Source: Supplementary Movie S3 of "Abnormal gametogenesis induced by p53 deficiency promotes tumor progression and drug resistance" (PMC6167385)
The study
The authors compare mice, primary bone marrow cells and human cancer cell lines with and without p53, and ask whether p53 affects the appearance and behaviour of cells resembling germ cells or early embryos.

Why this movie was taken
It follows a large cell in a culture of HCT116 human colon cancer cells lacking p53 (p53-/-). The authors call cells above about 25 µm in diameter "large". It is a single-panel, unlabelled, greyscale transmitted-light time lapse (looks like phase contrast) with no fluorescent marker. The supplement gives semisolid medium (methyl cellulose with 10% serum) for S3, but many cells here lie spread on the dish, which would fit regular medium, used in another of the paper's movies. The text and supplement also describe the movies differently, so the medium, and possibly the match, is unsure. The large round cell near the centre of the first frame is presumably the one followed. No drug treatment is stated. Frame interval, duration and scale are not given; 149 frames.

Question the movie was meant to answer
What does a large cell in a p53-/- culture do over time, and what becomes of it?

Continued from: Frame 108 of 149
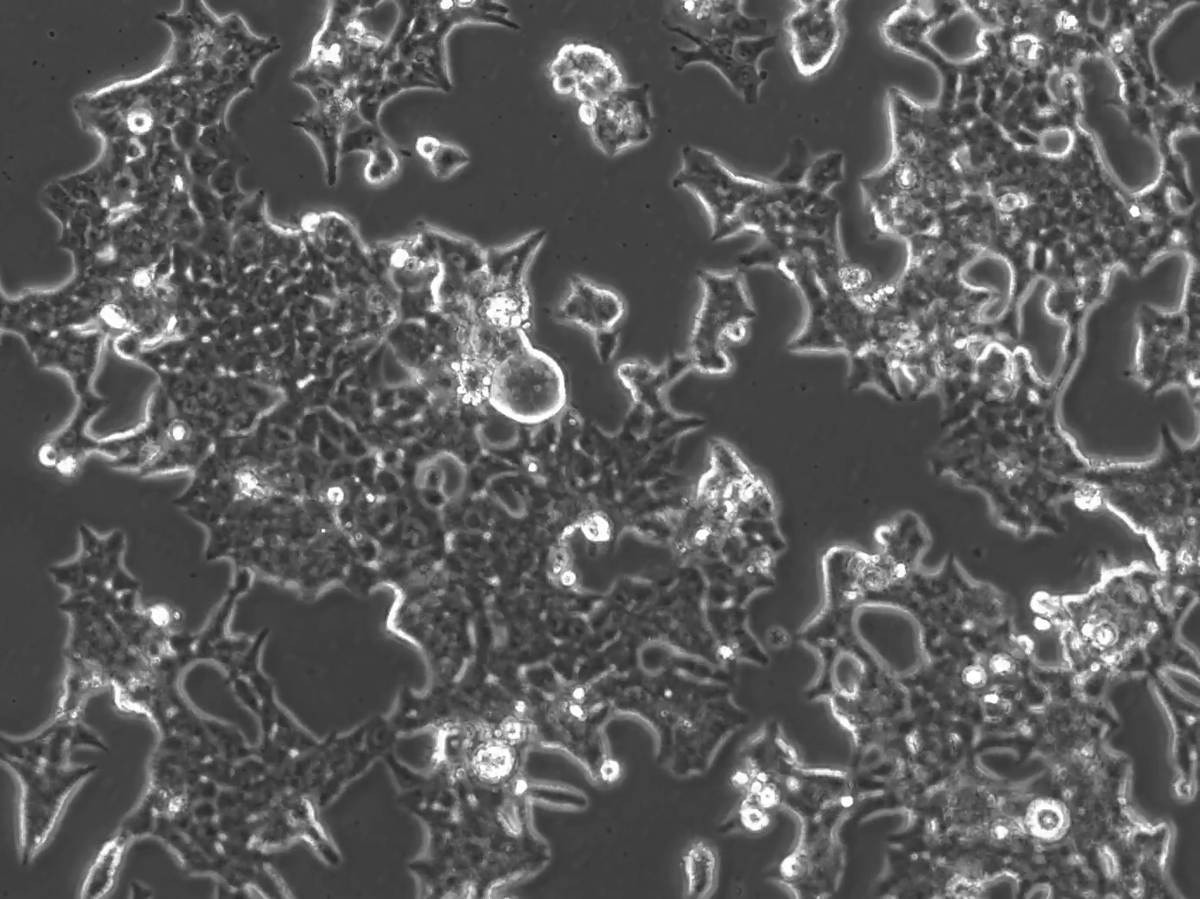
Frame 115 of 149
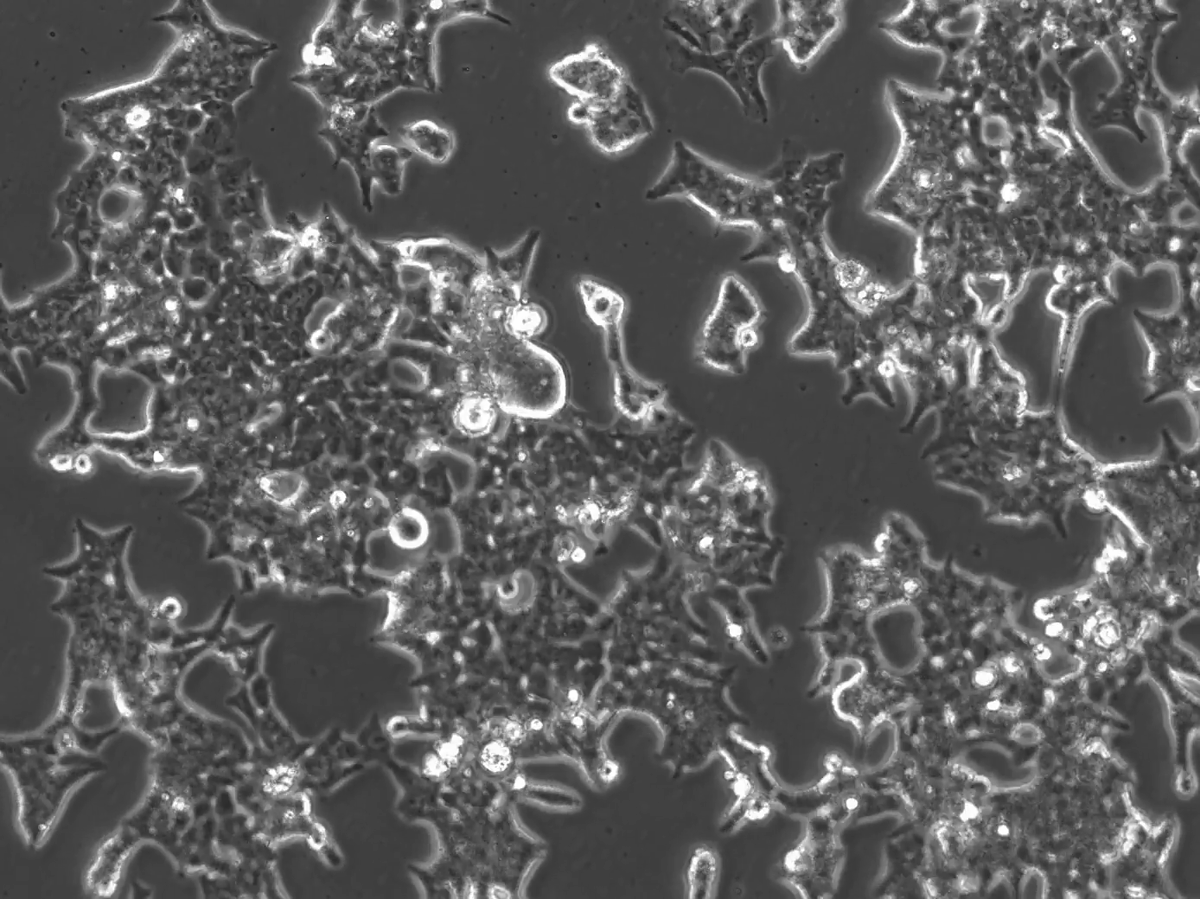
The round part of the giant reconnects with the granular cytoplasm beside it, which argues that it was a large lobe of a still-joined cell rather than a separate daughter. Its bright rim opens on the upper left at frame 109, and by 113–115 it is a smooth bulge grading into that sheet. Pressure in a weakly supported cortex probably inflated it; regression of a failed division and respreading could now be drawing it back. It does not rupture, so the failing cell I favoured at 108 looks less certain.

The two blebbing masses flanking it contract into bright, granular spheres by 114–115, each with a faint outer rim. Probably they are apoptotic fragments or neighbours whose membrane is lifting, although small rounded daughters cannot be excluded.

The large blebbed cell in the lower right island flattens by 110–111 without leaving obvious debris, consistent with mitotic exit, so blebbing alone is a poor sign of death here. The free cell beside the giant elongates, and its tail now touches the island below.

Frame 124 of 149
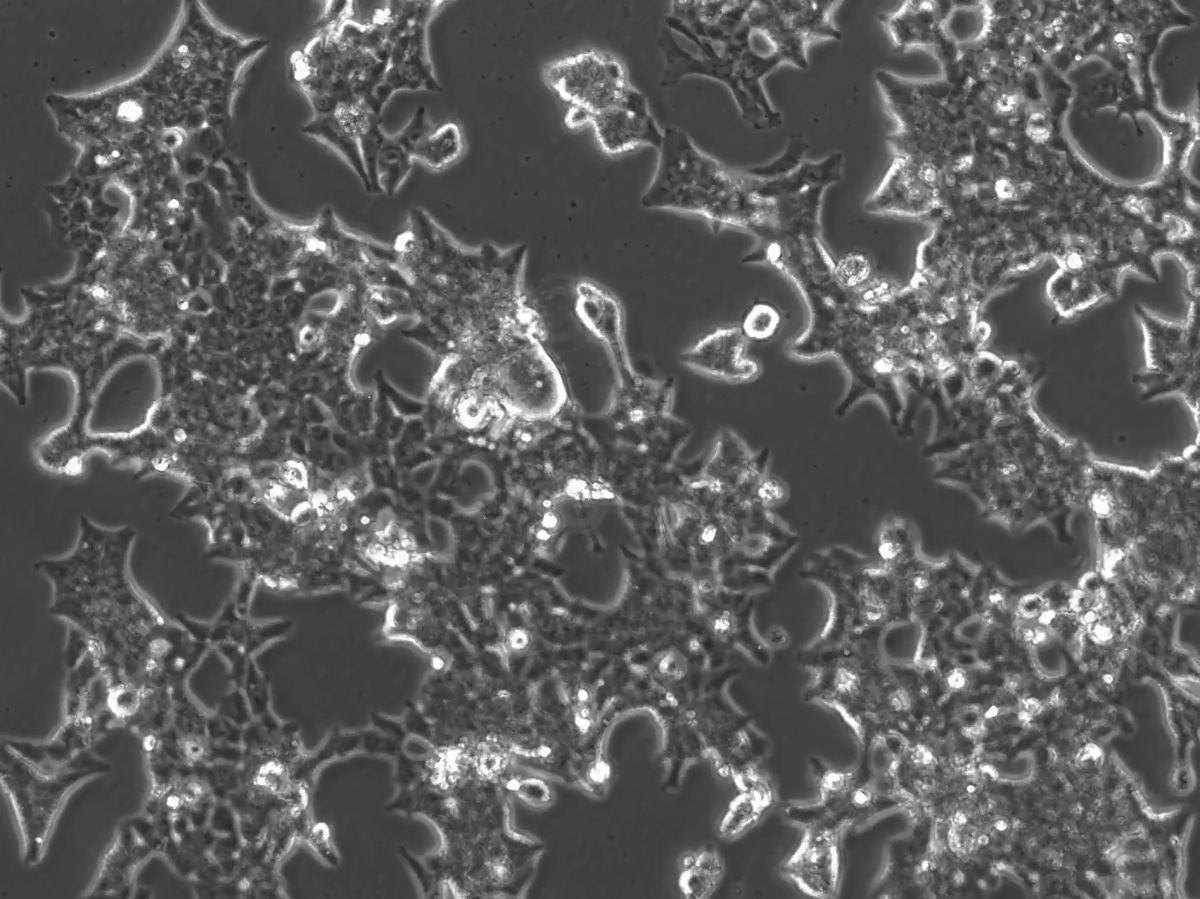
The giant neither completes a division nor dies over this interval; it stays a granular sheet joined to its swollen lobe. On its left a patch of dish opens at frame 117, a small bright sphere sits at its edge at 118–120, and when that sphere blebs and flattens at 121–122 a bright curved edge forms in its place, complete by 123–124. That edge may be the small cell respreading at the gap. A second bulge of the giant itself, pushed out through weak cortex, would look similar.

The two flanking spheres diverge. The upper one inflates a clear blister beside its bright core through 121 and has lost it by 122, leaving a small granular body, which fits blister rupture or shedding after apoptosis, so it was probably not a viable daughter. The lower one turns ring-shaped and comes to lie just inside the line of the new edge. The giant may be engulfing it, but overlap would look the same.

In the island below, a smooth, refractile round cell erupts into coarse blebs between 122 and 123, either disordered mitotic exit or death. One member of the small free group to the right rounds beside its attached neighbour, probably entering mitosis.

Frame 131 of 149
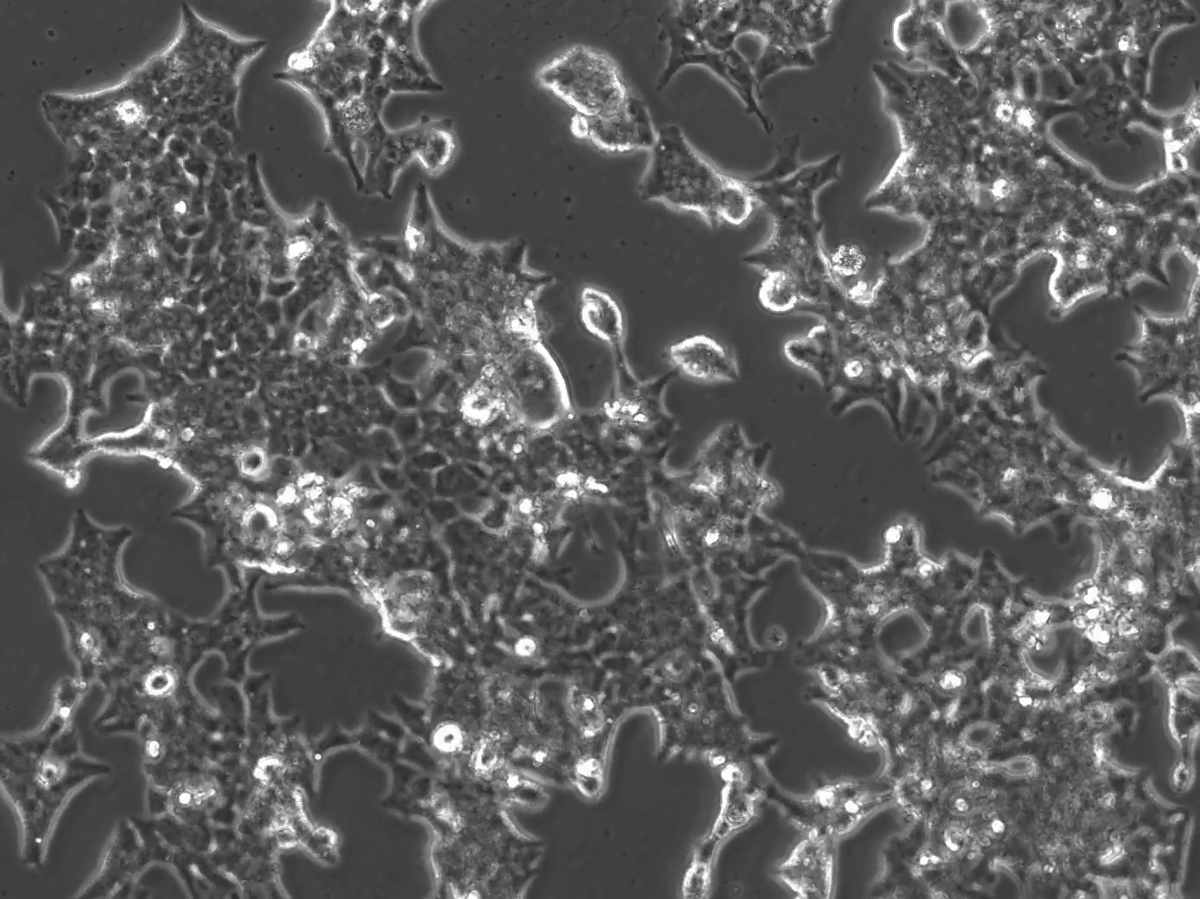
The giant is flattening slowly without completing a division. The bright curved edge on its left fades by about frames 129–130, and the larger lobe narrows, keeping a curved rim on its outer side. Falling cortical tension and renewed adhesion could be drawing the lobe into the granular cytoplasm, as expected after failed cytokinesis, though a hidden border between daughters is possible and the bright outer rim shows that it is still thick. The ring-shaped body, once the lower flanking sphere, remains beside the lobe; it could be an engulfed, overlying or dying small cell.

In the island below, the cell that erupted into blebs quiets by 125–126 and blends into the layer by 127, so disordered mitotic exit now fits better than death. Further left, small bright spheres accumulate by 131, and these could be dying or rounded cells.

I called the rounded free cell probably mitotic at 124, but it separates from its neighbour and attaches to the island on the right by 130 without visibly dividing, so that reading weakens.

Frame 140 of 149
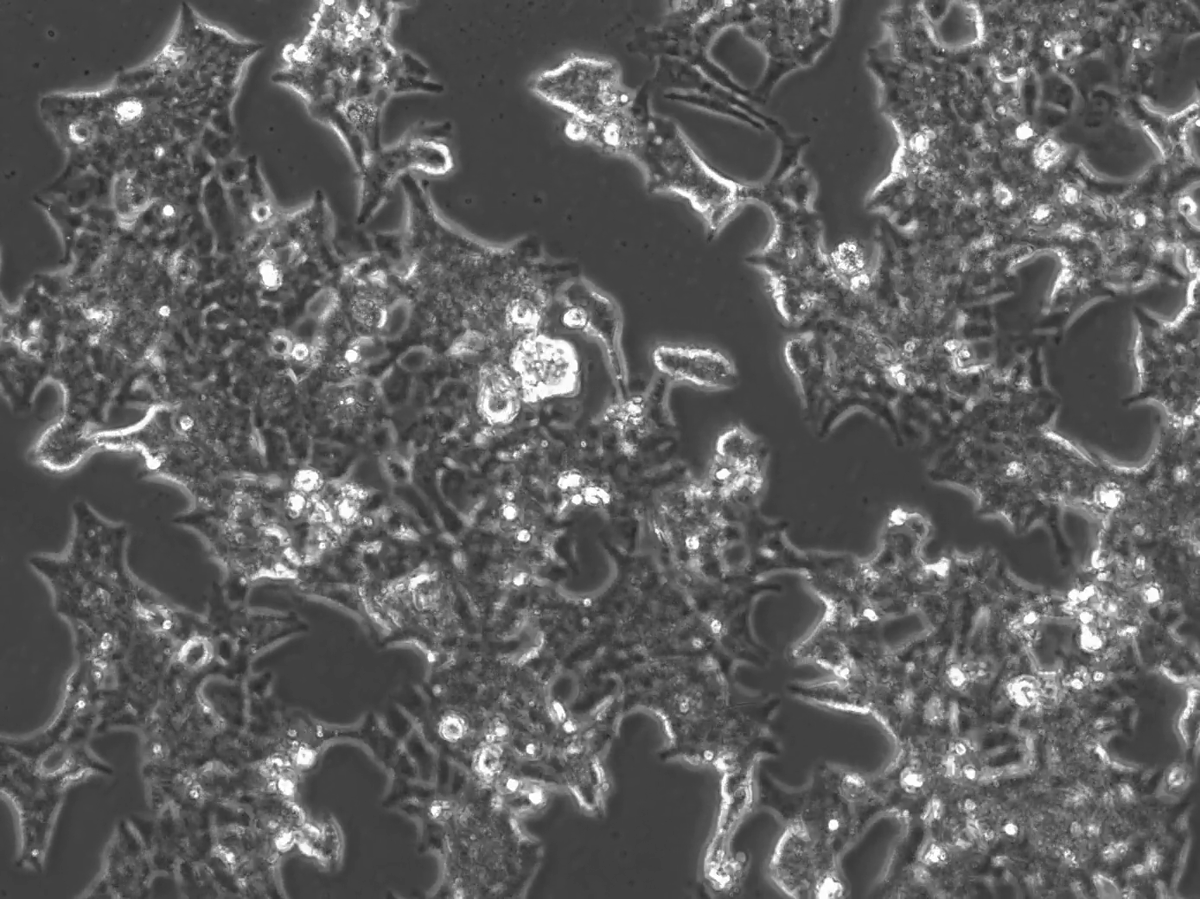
The giant's swollen lobe does not settle back into the sheet as I expected; it rounds and then blebs. It keeps its smooth, taut rim through frame 135, draws in to a thick-rimmed oval at 136, is a coarse blebbing mass by 137 and a tight cluster of beads by 138–139, then becomes a compact, bright, granular body by 140. Strong actomyosin contraction, with membrane tearing off the cortex, would produce this. Apoptosis is the likeliest cause after so long a rounding, but this culture has shown blebbing cells respread, so late mitotic exit remains open. The beads resemble a cluster of small cells, yet their rapid appearance and partial merging fit blebs better than cleavage.

The granular sheet beside it stays flat, so the lobe is behaving independently. That weakens my claim of a still-joined cell: the second mitosis may have given two unequal daughters, one respread and one failing. The ring-shaped body persists beside it, not visibly engulfed.

Elsewhere, free cells respread and thin processes bridge the upper islands.

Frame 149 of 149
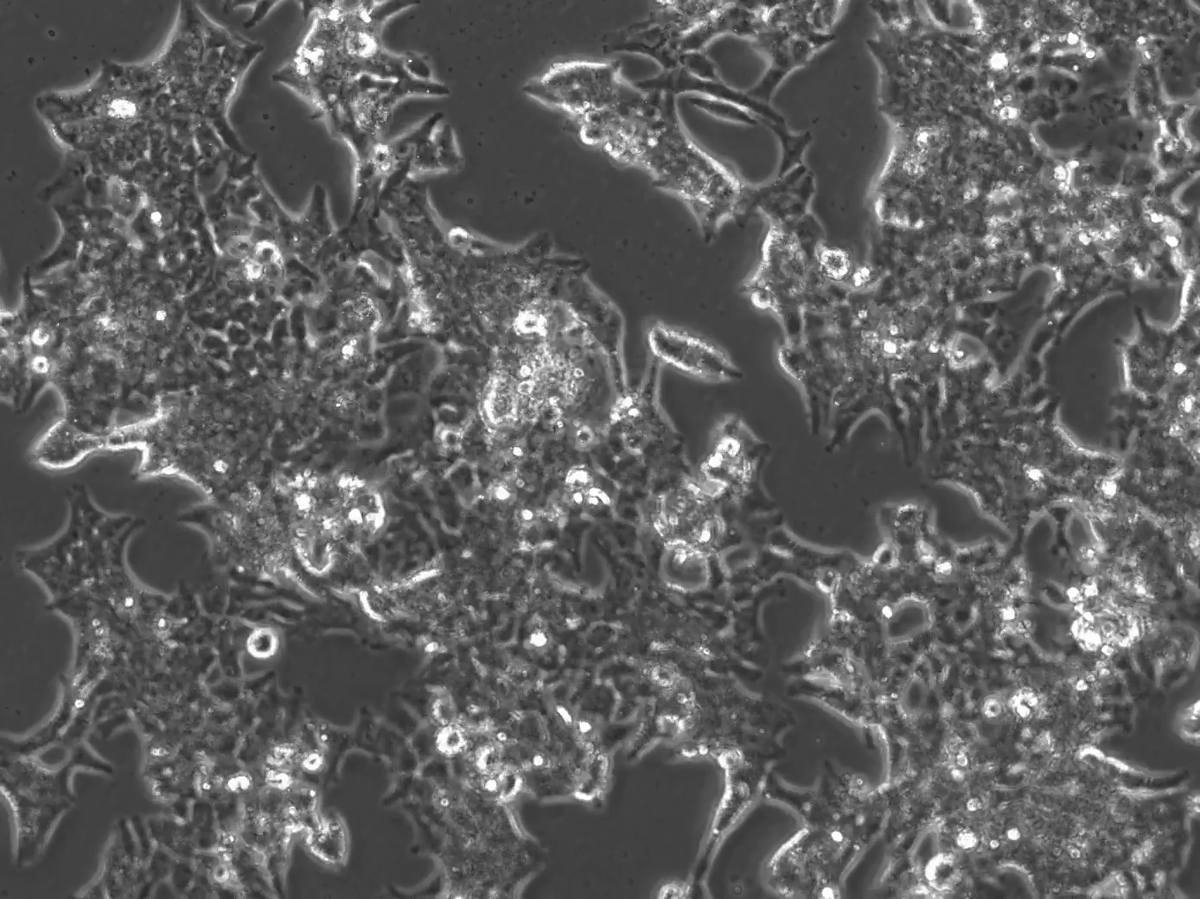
The giant's collapsed lobe abruptly loses its bright, thick appearance and is left as a granular patch, so its fate is unresolved and death is at least as likely as recovery. The change comes in one step between frames 140 and 141; the patch is then only about a fifth wider in area and hardly changes to 149. I see no lamella, no smooth margin and no nucleus-like rings. After the giant blebbed at 38–40, by contrast, its sheet grew several-fold with a visible margin. Loss of refractility with little spreading fits lysis after apoptosis. A weak respreading after late mitotic exit remains possible. The small round bodies in the patch could be vesicles, apoptotic bodies or overlying cells. The neighbouring ring-shaped body fades into the patch's edge.

Overall, this p53-/- giant appears to enter mitosis at least twice without producing separate, lasting daughters. The flat granular sheet beside the lobe probably survives, as one cell or as the respread part of an unequal division. I see no convincing release of viable small cells.

Nearby, cells extend processes that narrow a gap in the lower left, where one small cell stays rounded and drifts. In the left island, small cells sharpen into a cobblestone pattern from about 145.

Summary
HCT116 cells attach, spread and join into epithelial islands that cover much of the dish by frame 149. The giant cell starts as a thick sphere, erupts into blebs at frame 2, regains one outline by 5 and flattens by about 20, perhaps after a failed mitosis. It rounds at 33–36, becomes notched at 37 and at 38 forms two unequal masses joined by a strand. Both flatten, and the border between them fades from 44. Small cells are exposed in its territory at 37; those seen from 48 appear mainly because the focus changes. From about 62 to 87 a broad cell with many probable nuclei occupies this site (clearest at 78–86). I take it to be the same giant, although crowding at 47–62 makes that inferred. A second granular patch borders it at 65–72, and that border is gone by 77. The nuclear rings vanish at 88; the cell rounds by 93, then clefts and blebs at 96–97. Part flattens, while a large lobe stays swollen (102–135), rounds and blebs (136–140), and then loses its refractility, leaving a granular patch (141–149). In HCT116 cells, p53 often stops proliferation after genome doubling (PMC8881269), but in another study most binucleate cells with p53 still entered mitosis, and p53 loss in other cell types mainly increased multipolar division (PMC3208627). No p53-positive control is shown.

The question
The movie answers partly. The large cell attaches, spreads, becomes or is revealed as multinucleate, and alternates between round and flat forms. It probably attempts mitosis twice (33–43 and 88–101), and the opening sphere may be the end of an earlier attempt. Its round forms get wider, by about a tenth and then a fifth, which argues against losing much of its mass as offspring, although halos make this rough. It ends as a flat granular sheet, probably alive, beside a collapsed lobe that may have died; the final cell number is unclear. Small cells at its site could suggest that it produced them, but small cells touched it from frame 1, one divides there by itself at 52–54, and I saw no furrows or buds releasing viable small cells, so overlap seems likelier. The attached growth and this course fit the legend given to Movie S1 better; the file labelled S1 shows unattached clusters, so the two may have been exchanged. One unlabelled cell cannot show germ-cell or embryo-like identity, or that p53 loss caused this.

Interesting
First, many nucleus-like rings disappear together at 87–88, before the giant rounds and while neighbours keep their detail. This suggests that one cytoplasmic signal, probably CDK1–cyclin B, drives many nuclei into mitosis at once. I am moderately confident. Histone H2B and lamin reporters, with a cyclin B1 sensor, would test it.

Second, coarse blebbing is often followed by flattening: in the giant (2–10, 38–44 and 97–101) and in neighbours (109–111 and 123–127). In other cells, a weakened link between membrane and cortex causes polar blebbing, furrow regression and multinucleate cells (PMC6933522), so a weak cortex could explain both the blebs and the failed divisions. Blebbing can also precede death here: a neighbour blebs at 66–70 and condenses by 73, and the giant's lobe may have lysed at 141. A live caspase-3 reporter with actin and H2B labels would separate these.

Third, small cells disappear under the giant's sheet and reappear when it retracts (20–37), and a border with a second granular patch fades at 72–77. The giant may crawl over, engulf or fuse with neighbours, which could mimic release of offspring or add nuclei. I am moderately confident of overlap and unsure about engulfment and fusion. Mixing giants and small cells carrying different membrane labels, with confocal time lapse, would distinguish these from true budding.

